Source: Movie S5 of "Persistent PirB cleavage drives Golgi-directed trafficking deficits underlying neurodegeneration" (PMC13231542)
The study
The authors examine cleavage of the neuronal immune receptor PirB, which binds amyloid-β (Aβ) oligomers, and test whether it affects Golgi function and vesicle transport in mouse neurons and Alzheimer's disease models.

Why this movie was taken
It compares vesicle traffic in axons of live primary hippocampal neurons from wild-type mice, treated with DMSO (vehicle; top row) or Aβ oligomers (bottom row; methods give 100 nM, imaged 4 h after addition), with a control (left column) or overexpressing the GAT domain of the Golgi-associated adaptor GGA3 (right column). NPY-mCherry marks secretory vesicles; it is presumably the signal shown in cyan. The matching figure describes the imaged region as axon segments adjacent to the soma; the movie does not label soma or direction. Neurons were transfected at day 3 in culture and imaged about 48 h later, one frame per second; the printed clock runs 0:00 to 2:00 (min:s). The scale bar is unlabelled in the movie (10 µm in the matching figure).

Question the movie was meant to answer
Does NPY vesicle movement along the axon differ between DMSO and Aβ oligomer treatment, and between control and GAT expression?

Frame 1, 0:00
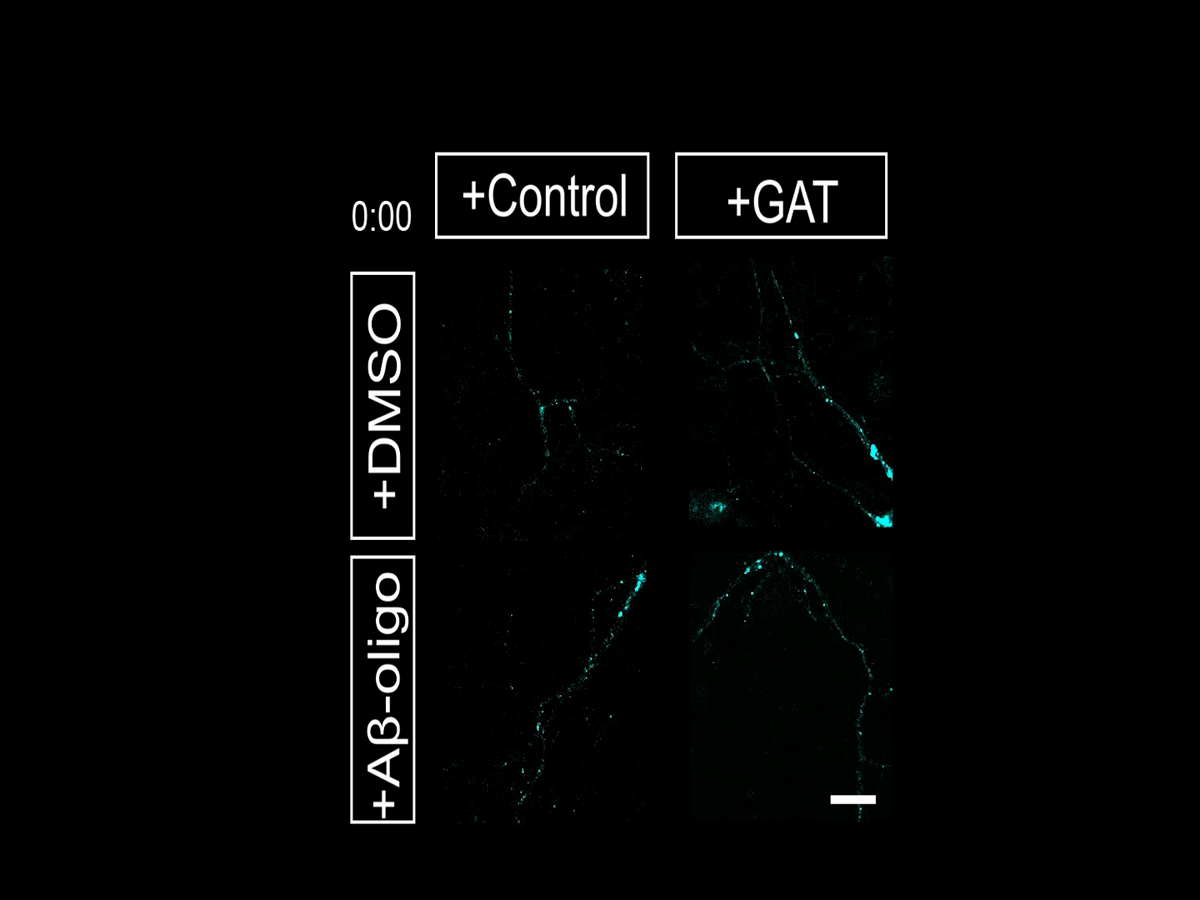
Each hippocampal axon here carries secretory cargo made in the soma. NPY-mCherry is packaged into dense-core vesicles at the trans-Golgi network. From other work, kinesins, chiefly KIF1A, carry these vesicles outward along axonal microtubules, while dynein returns them, with frequent pauses and reversals. The experiment asks whether Aβ oligomers, which bind PirB, disturb this traffic, and whether the GAT domain of GGA3 alters the outcome. GAT normally binds active ARF GTPases and ubiquitin at the Golgi, so the isolated domain could compete with endogenous adaptors or with another GAT-binding partner; which applies here is not yet clear.

At time zero, vesicles already populate axons in all four conditions, so each neuron has exported NPY cargo: discrete puncta line the thin processes, sparse and faint in the DMSO control and denser in the Aβ control. Larger NPY-rich clusters fill the thicker stretches of the DMSO + GAT neurites and one end of the Aβ control axon. They could be cargo crowded near the soma, local swellings or stalled vesicles. Transfection varies between neurons, so brightness cannot be read as a treatment effect, and one frame cannot separate moving vesicles from parked ones. The coming displacements, including their direction, must decide that.

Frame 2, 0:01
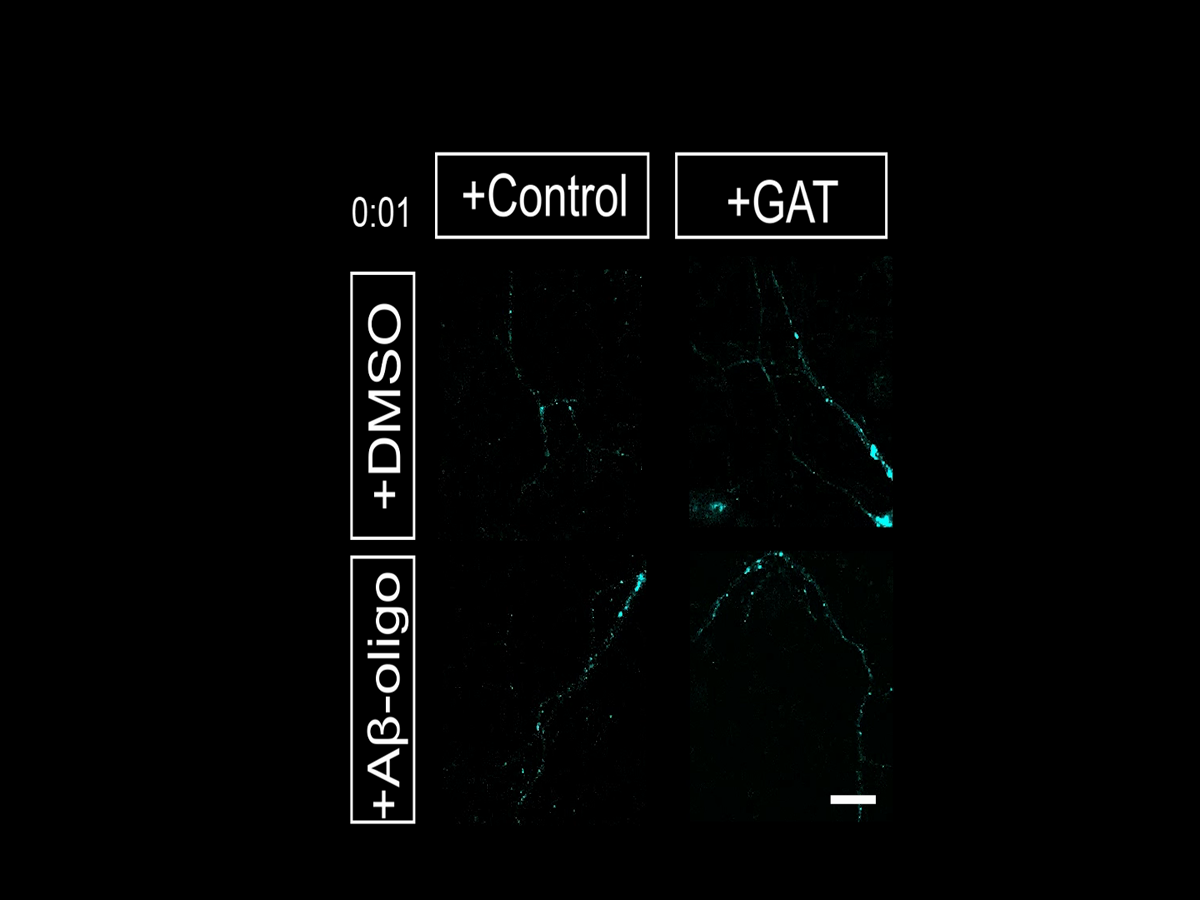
No vesicle position can be said to have held or changed over this second, because the image in all four conditions is effectively a repeat of the first. The lack of movement therefore says nothing about whether the NPY-mCherry puncta are paused, tethered or running.

From other work, NPY vesicles in axons of the mouse cortex travel at about 1.0 to 1.5 µm/s and pause for only about an eighth of the time they are tracked (PMC9718525). A running vesicle should therefore shift by about a tenth of the scale bar each second (if the bar is 10 µm), enough to follow along an uncrowded axon. Judging whether Aβ oligomers stall this cargo needs tracks over the coming seconds, and above all vesicles that can be followed one at a time between the bright clusters.

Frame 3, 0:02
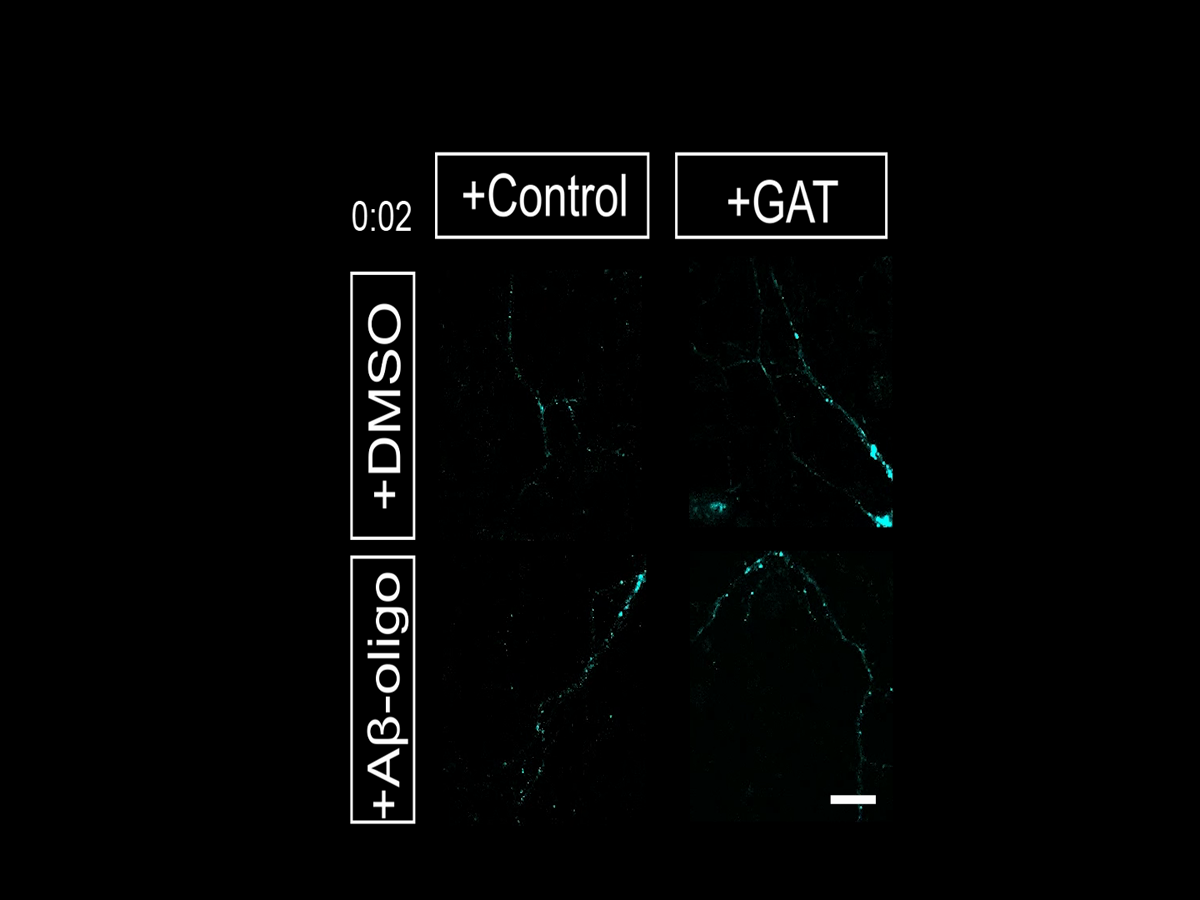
The DMSO control axon gives the first hint of vesicle movement, though not yet a track. One NPY-mCherry punctum on the upper shaft lies slightly closer to the branch point, by roughly 1 µm if the bar is 10 µm. That fits a motor-driven step, but one vesicle fading as a neighbour brightens would look the same. At the branch point, the NPY signal now stretches a little way up the shaft, and the bright spot on the side branch has dimmed into a short string of puncta. Closely packed vesicles may be separating or shuffling there, but the signal is faint and changes this small are close to frame-to-frame flicker.

The large NPY-rich clusters in the DMSO + GAT and Aβ control neurites, and the brightest puncta of the Aβ + GAT neuron, stay put. They behave as a paused or crowded pool so far, in both vehicle and Aβ conditions, so their immobility does not yet point to an Aβ effect.

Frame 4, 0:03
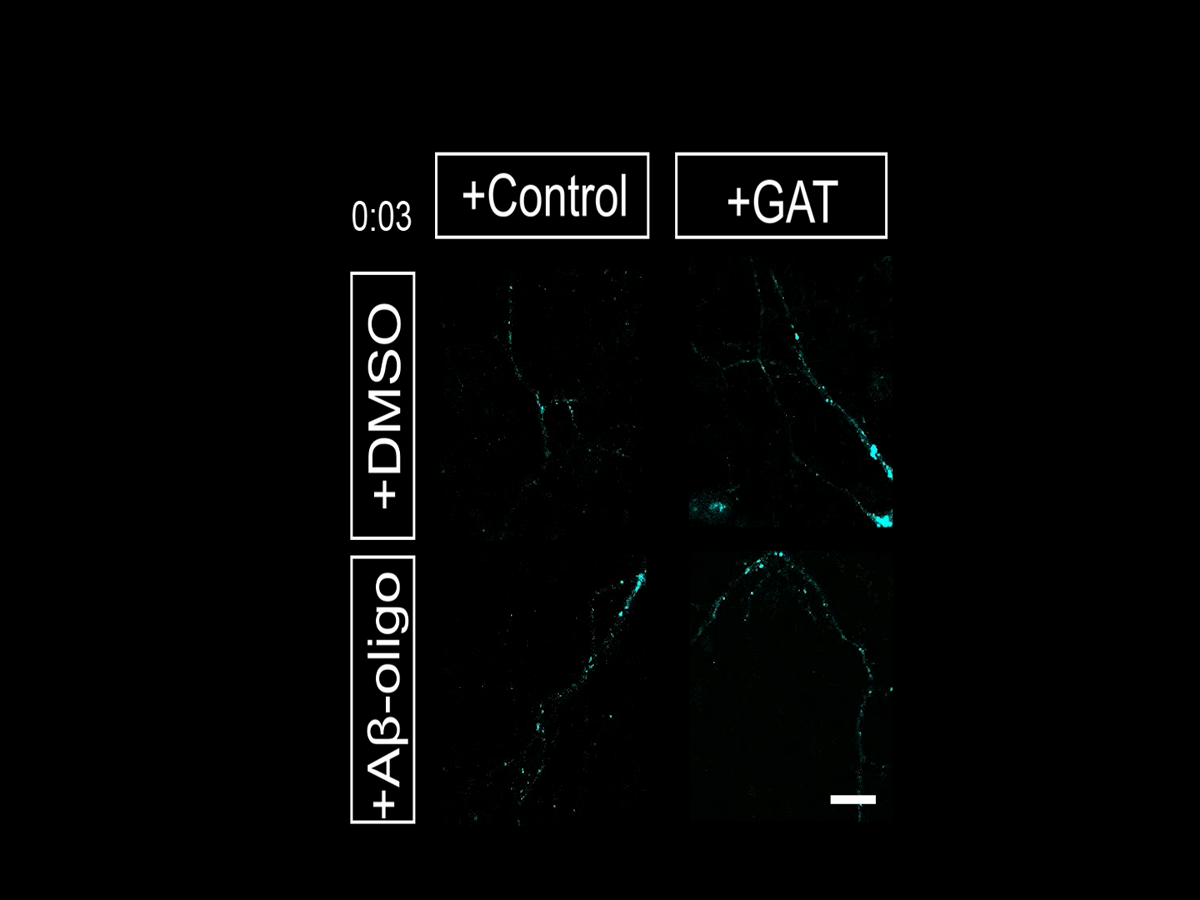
In the DMSO control axon, vesicle transport now looks more likely. On the upper shaft, one NPY-mCherry punctum lies about 1 µm closer to the branch point than a second ago, and another farther up lies about 1 µm farther from it (if the bar is 10 µm). Shifts of this size match fast microtubule-based transport. If the first is the vesicle that shifted in the previous second, it has made two steps the same way, as a motor-driven run would. The opposite shift could mean kinesin and dynein are both at work, but with the soma unmarked neither can be assigned, and faint neighbours swapping brightness remain possible.

The spot at the branch point stays put while the NPY signal just above it becomes clearer, so that part of the earlier change persisted; vesicles may be gathering or separating there. The brightest clusters in the other three neurites again hold still, which is too brief a pause to call stalling.

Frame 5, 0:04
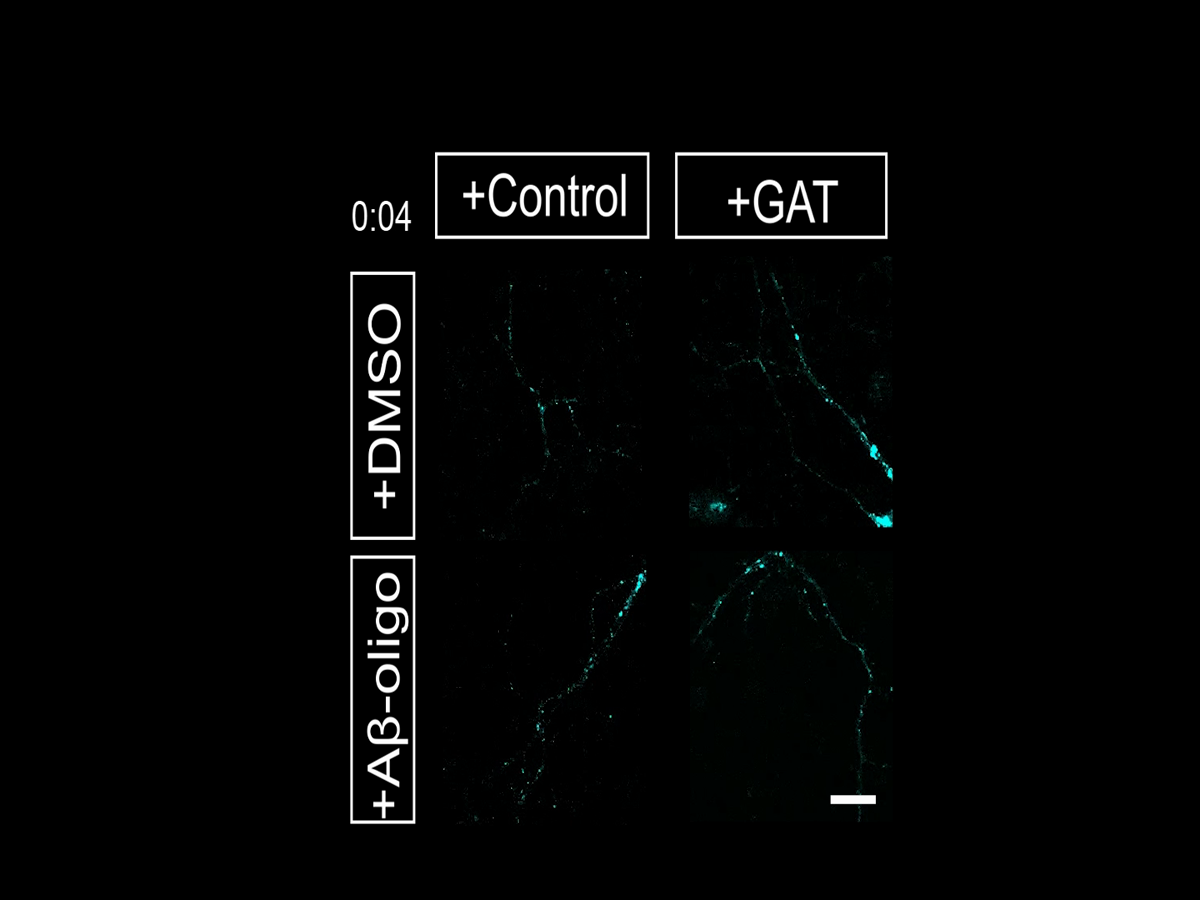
The DMSO control axon is now clearly transporting cargo in both directions. A bright, slightly elongated NPY-mCherry punctum is leaving the branch point up the shaft: it has travelled about 3 µm in two seconds and left a dim gap behind it (distances assume a 10 µm bar). At about 1.5 µm/s it moves like a vesicle, or a small group, on a processive microtubule motor. Much signal stays at the branch point, so only part of that cargo was free to go.

On the upper shaft, the vesicle heading for the branch point has made a third step of just over 1 µm the same way, so it is a steady run and not flicker between neighbours. The two vesicles approach each other on one shaft, which fits kinesin and dynein working side by side; with the soma unmarked, neither can be assigned.

In Aβ + GAT, a dimmer vesicle on the left branch has begun to move away from the apex, by roughly 2 µm, while the brightest puncta stay nearly in place. The large clusters in DMSO + GAT and the Aβ control remain parked, and so do the separate puncta along the Aβ control axon.

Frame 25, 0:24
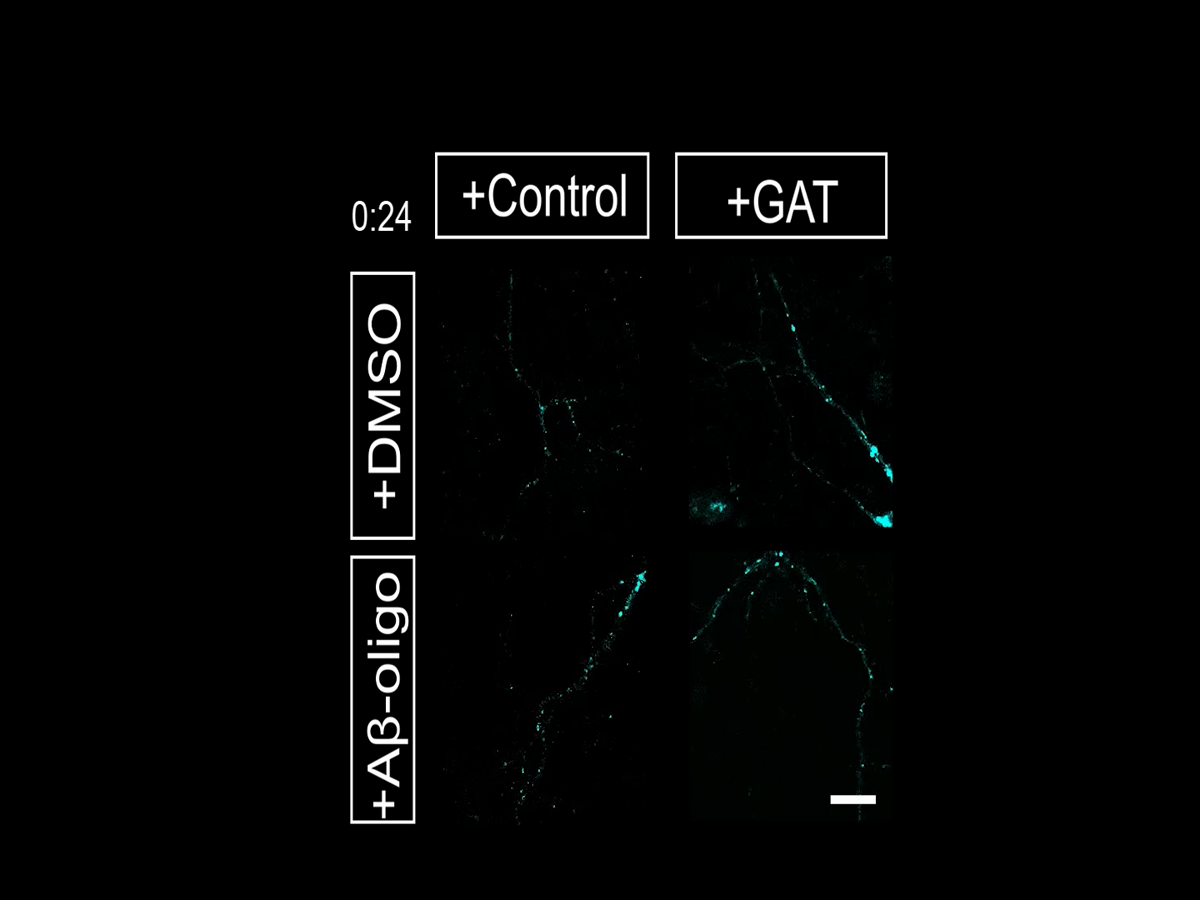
The axons carry NPY cargo over long distances in three conditions, while the Aβ control axon moves none. In the DMSO control, the vesicle that left the branch point ran about 26 µm up the shaft and out of view in roughly 20 s, at 1.3 µm/s (if the bar is 10 µm). It passed the slower vesicle heading the other way, which has covered about 9 µm toward the branch point. Other vesicles have moved away along the lower neurite at up to 0.7 µm/s, one of them from the branch point itself. Such two-way traffic fits motors of both directions sharing one microtubule bundle.

In DMSO + GAT, vesicles run along the thin neurite at about 1 µm/s, one from near the corner cluster. The bright upper-shaft punctum shifted about 2 µm away from the large clusters by 0:12 and then stopped.

In Aβ + GAT, a vesicle on the left branch went outward, reversed and came back past its starting point, while another travelled about 5 µm to the apex.

In the Aβ control, separate puncta all along the axon hold their sites. They are not crowded outside the bright end, so this is absence of movement and not hidden exchange, though in one axon only.

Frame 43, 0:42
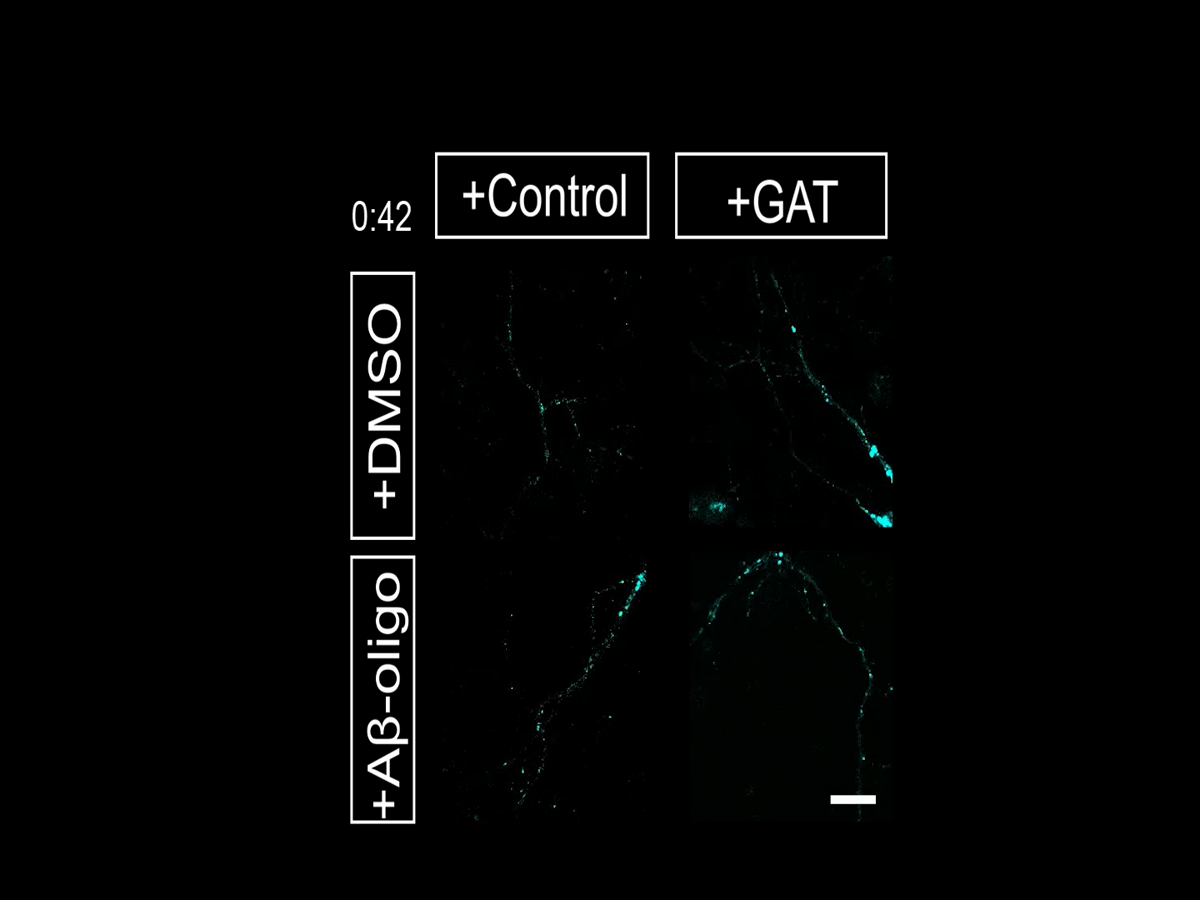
Both GAT neurons and the DMSO control keep moving NPY vesicles, and the Aβ control still moves none. In the DMSO control, the vesicle descending the upper shaft has gone another 10 µm and reached the branch point (distances assume a 10 µm bar), at about 0.5 µm/s. On the lower neurite, vesicles pass in opposite directions, and one of them parks there. On the side branch, a punctum that had sat at the corner since the start jumped about 5 µm back toward the branch point near 0:30 and stopped, so a long-parked vesicle can still engage a motor.

In DMSO + GAT, one vesicle has run some 24 µm along the thin neurite since 0:24, away from the corner cluster, at about 1.2 µm/s.

In Aβ + GAT, the vesicle returning along the left branch has joined the cluster near the apex. The one at the end of that branch left view briefly and came back inward. On the long right branch, a broad group of NPY signal moves away from the apex at about 0.7 µm/s, and a vesicle far beyond the bend made one short step toward the apex and paused.

The largest clusters persist in both the Aβ control and DMSO + GAT, but only the Aβ control lacks moving vesicles around them.

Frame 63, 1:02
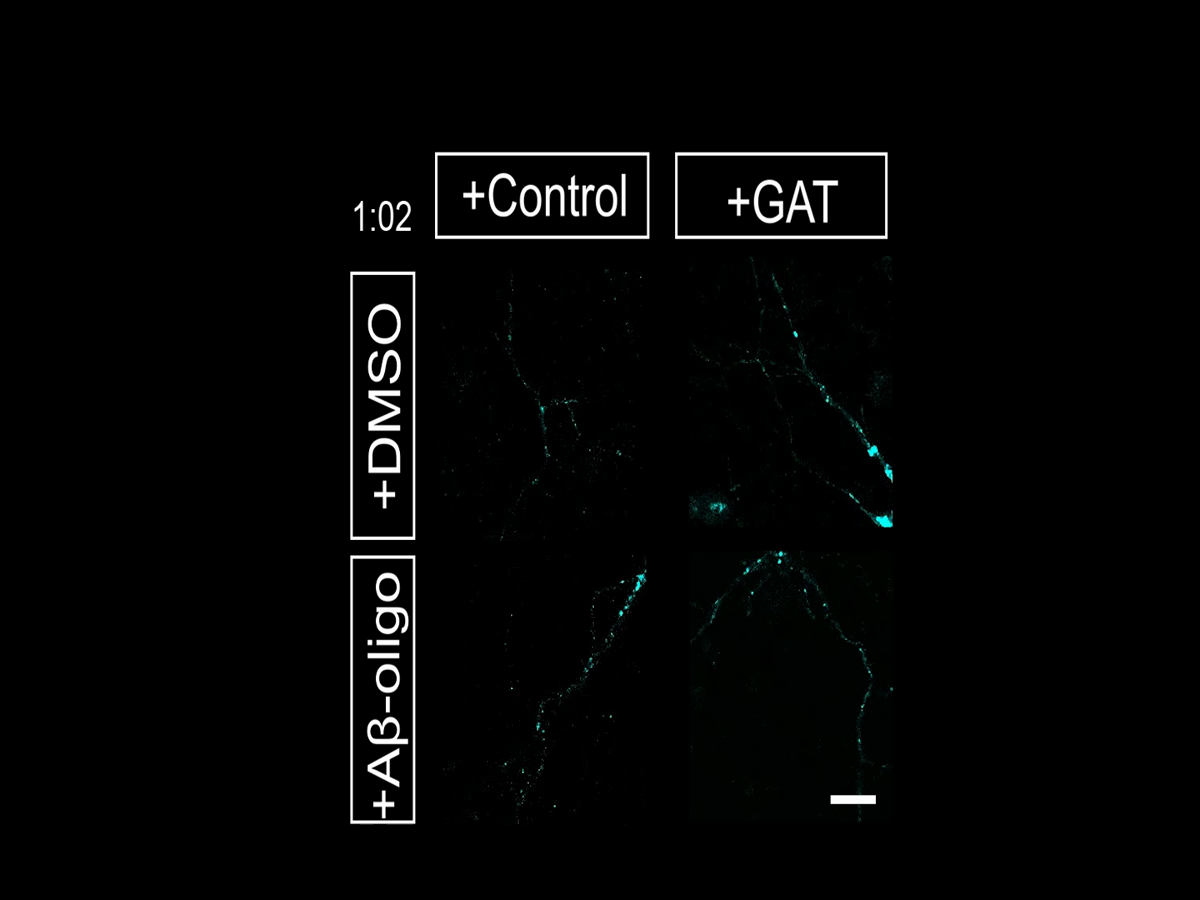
The DMSO control axon sends vesicles straight through its branch point in both directions. The vesicle from the upper shaft crossed the branch point, paused about 5 µm beyond it from 0:48 to 0:56 and then moved on down the lower neurite (if the bar is 10 µm). Another came up from below, passed through from about 0:50 and is now some 8 µm up the shaft. The parked pool there does not grow, so arriving vesicles are not simply captured.

In DMSO + GAT, the vesicle on the thin neurite ran on past the crossing and out along the left branch. Bright NPY cargo has also spread about 8 µm out of the corner cluster, showing that this pool is not fixed. The bright upper-shaft punctum has drifted about 1 µm back toward the large clusters, as a loosely tethered vesicle or one pulled by opposing motors might.

In Aβ + GAT, the vesicle far down the right branch woke at 0:43, moved 4 µm toward the apex and parked again at 0:52, while the broad NPY group ran past the bend in the opposite direction. Stop-and-go transport therefore continues with Aβ oligomers present.

The Aβ control again shows no displaced vesicle.

